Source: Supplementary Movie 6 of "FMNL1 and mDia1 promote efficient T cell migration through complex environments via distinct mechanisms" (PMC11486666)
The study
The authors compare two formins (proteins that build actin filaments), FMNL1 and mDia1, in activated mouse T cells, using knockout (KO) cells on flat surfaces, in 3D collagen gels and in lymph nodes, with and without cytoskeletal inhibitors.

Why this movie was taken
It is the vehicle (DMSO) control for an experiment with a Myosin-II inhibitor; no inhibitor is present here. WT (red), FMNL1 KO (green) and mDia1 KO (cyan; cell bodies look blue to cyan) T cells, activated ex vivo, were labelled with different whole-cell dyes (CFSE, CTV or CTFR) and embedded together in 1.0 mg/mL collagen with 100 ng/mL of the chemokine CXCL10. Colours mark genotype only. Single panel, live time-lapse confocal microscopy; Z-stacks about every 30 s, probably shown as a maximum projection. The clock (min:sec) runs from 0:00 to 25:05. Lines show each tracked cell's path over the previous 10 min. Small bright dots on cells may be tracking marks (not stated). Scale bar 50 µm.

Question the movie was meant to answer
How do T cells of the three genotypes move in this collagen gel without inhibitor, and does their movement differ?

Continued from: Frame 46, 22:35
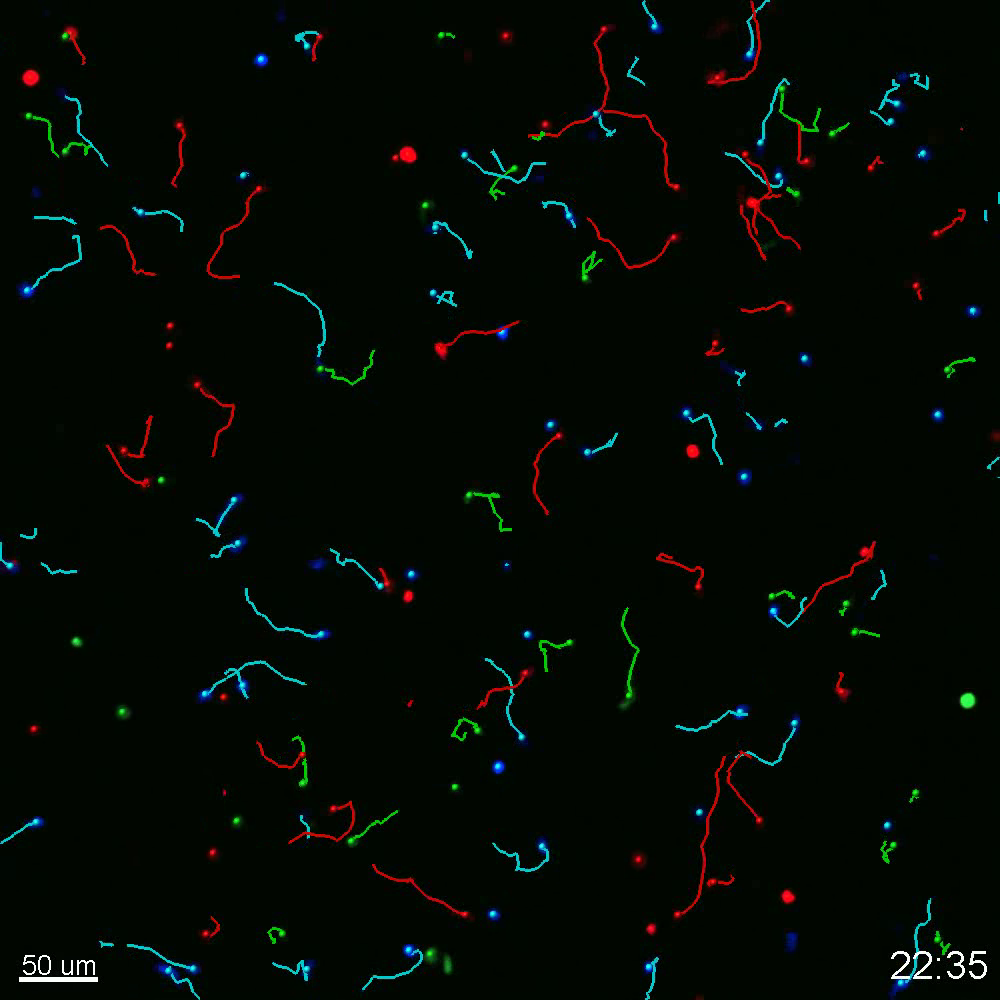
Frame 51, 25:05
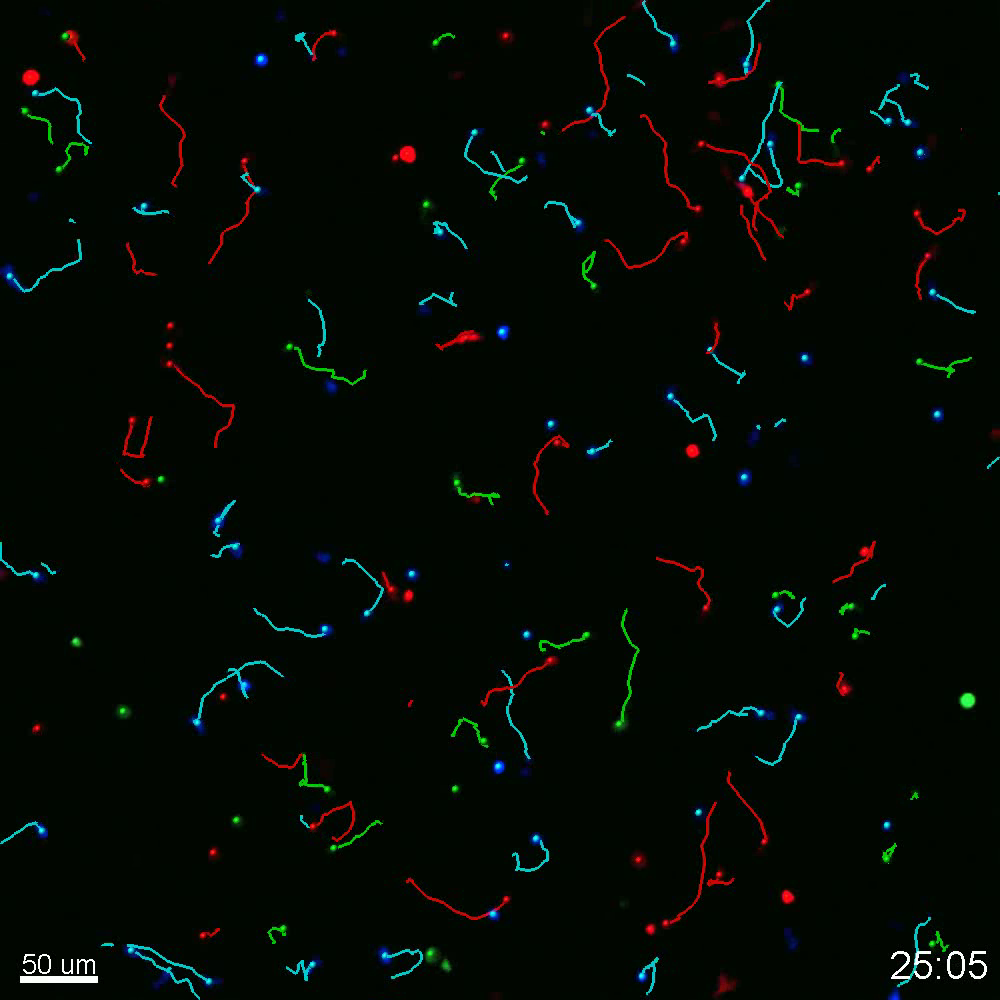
T cells of all three genotypes are still migrating at 25 min, giving a baseline with Myosin-II active. A WT cell reverses and stretches about 20–25 µm back along its own path, probably because repolarization turned it into a channel it had already passed through. Another WT cell runs about 28 µm past a stationary mDia1 KO cell, so a parked neighbour need not block the route. The leading WT cell, by contrast, slows to less than 10 µm in 2.5 min as it nears a stationary round WT cell. An mDia1 KO cell halted beside a WT cell starts to slip around it at about 23:35 and then moves off about 17 µm, which fits obstruction but does not prove it.

The best WT and mDia1 KO cells advance about 27–29 µm. The best FMNL1 KO cell covers about 24 µm, and the earlier steady runner adds about 19 µm.

Overall, neither formin is essential for polarizing, turning or running here. Across the movie the median tracked speed is about 3.6 µm/min for WT, 4.5 for mDia1 KO and 2.8 for FMNL1 KO. Among cells that ever run more than 10 µm in 3 min, the best such run is typically about 24, 22 and 16 µm. Losing FMNL1 therefore seems to shorten runs as well as make them somewhat rarer, while mDia1 KO cells match WT. This is one field, so the difference still needs replication.

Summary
Activated T cells crossed the collagen by amoeboid migration, probably driven by an actin-rich front and Myosin-II contraction; neither protein is labelled. CXCL10 mixed through the gel would be expected to raise motility without setting a direction, and the paths do point in many directions. At 0:00 cells of all three genotypes included round and elongated forms. By 3:30 motile cells of each were crawling, and by 7:01 they alternated runs, pauses and turns. One WT cell led almost throughout, ending about 230 µm from its start after 22.5 min (about 10 µm/min) despite dipping out of view near 19:34. By 13:33 an mDia1 KO cell had instead reversed across its earlier path, so ground covered depended on persistence as well as speed. At about 16:03 a round FMNL1 KO cell pushed out a front and its body followed; it reached about 30 µm in 3 min by 22:35. WT paths converged on one small area from 19:34. The share of running cells fell somewhat after the first minutes, perhaps partly because fast cells left the imaged depth, but at 25:05 cells of every genotype were still moving, while some in each had never moved.

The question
The movie answers this largely, for one field. T cells lacking either formin can polarize, turn and run with Myosin-II uninhibited. Median tracked speed was about 3.6 µm/min for WT, 4.5 for mDia1 KO and 2.8 for FMNL1 KO (91, 82 and 52 tracks). About 68%, 78% and 60% of them ran more than 10 µm in some 3-min window; among those runners the best such run was typically about 24, 22 and 16 µm. I therefore see no mDia1 KO defect and a modest FMNL1 KO deficit, more in run length and speed than in whether a cell can run. The steady FMNL1 KO run at 22:35 argues against an absolute limit. FMNL1 builds actin behind the nucleus and matters most at restrictive openings [PMC7308091], which would fit a partial defect in this gel. Published mDia1 defects include weaker LFA-1-driven adhesion and migration [PMC3832380]; this gel probably offers little LFA-1 ligand, which may hide them. Broken tracks and cells leaving the imaged depth make these numbers approximate. As the control alone, this movie cannot show Myosin-II dependence. In the companion inhibitor movie, measured the same way, none of 30 FMNL1 KO tracks ran more than 10 µm in 3 min, against about half of WT and 44% of mDia1 KO tracks.

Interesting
1. A stationary T cell can switch to sustained running. One round FMNL1 KO cell stayed within about 1–2 µm through 13:33, extended a front at about 16:03, and travelled roughly 75–80 µm along its path by 25:05. Some immobile cells may therefore be in a reversible resting state, or have just finished dividing. The switch is clear, its cause unknown. Longer imaging with F-actin, viability and cell-cycle reporters would test this.

2. T cells may share routes. Several WT paths cross one small area at 19:34 and 25:05, which could be a wide gap, a fibre track or cell–cell attraction. I am moderately sure of the convergence, but not of its cause. Fibre reflection imaging with 3D tracks, compared against randomized paths, would separate these.

3. Cells choose among routes, sometimes visibly. An mDia1 KO cell carried two leading lobes at 16:33, an mDia1 KO cell reversed across its path by 13:33, and a WT cell retraced its own path at 25:05. Competing fronts at a fork, a previously opened channel or a dead end could each explain this. Confidence is low to moderate. Front reporters and reversal frequency across collagen densities, with imaged pores, would test it.

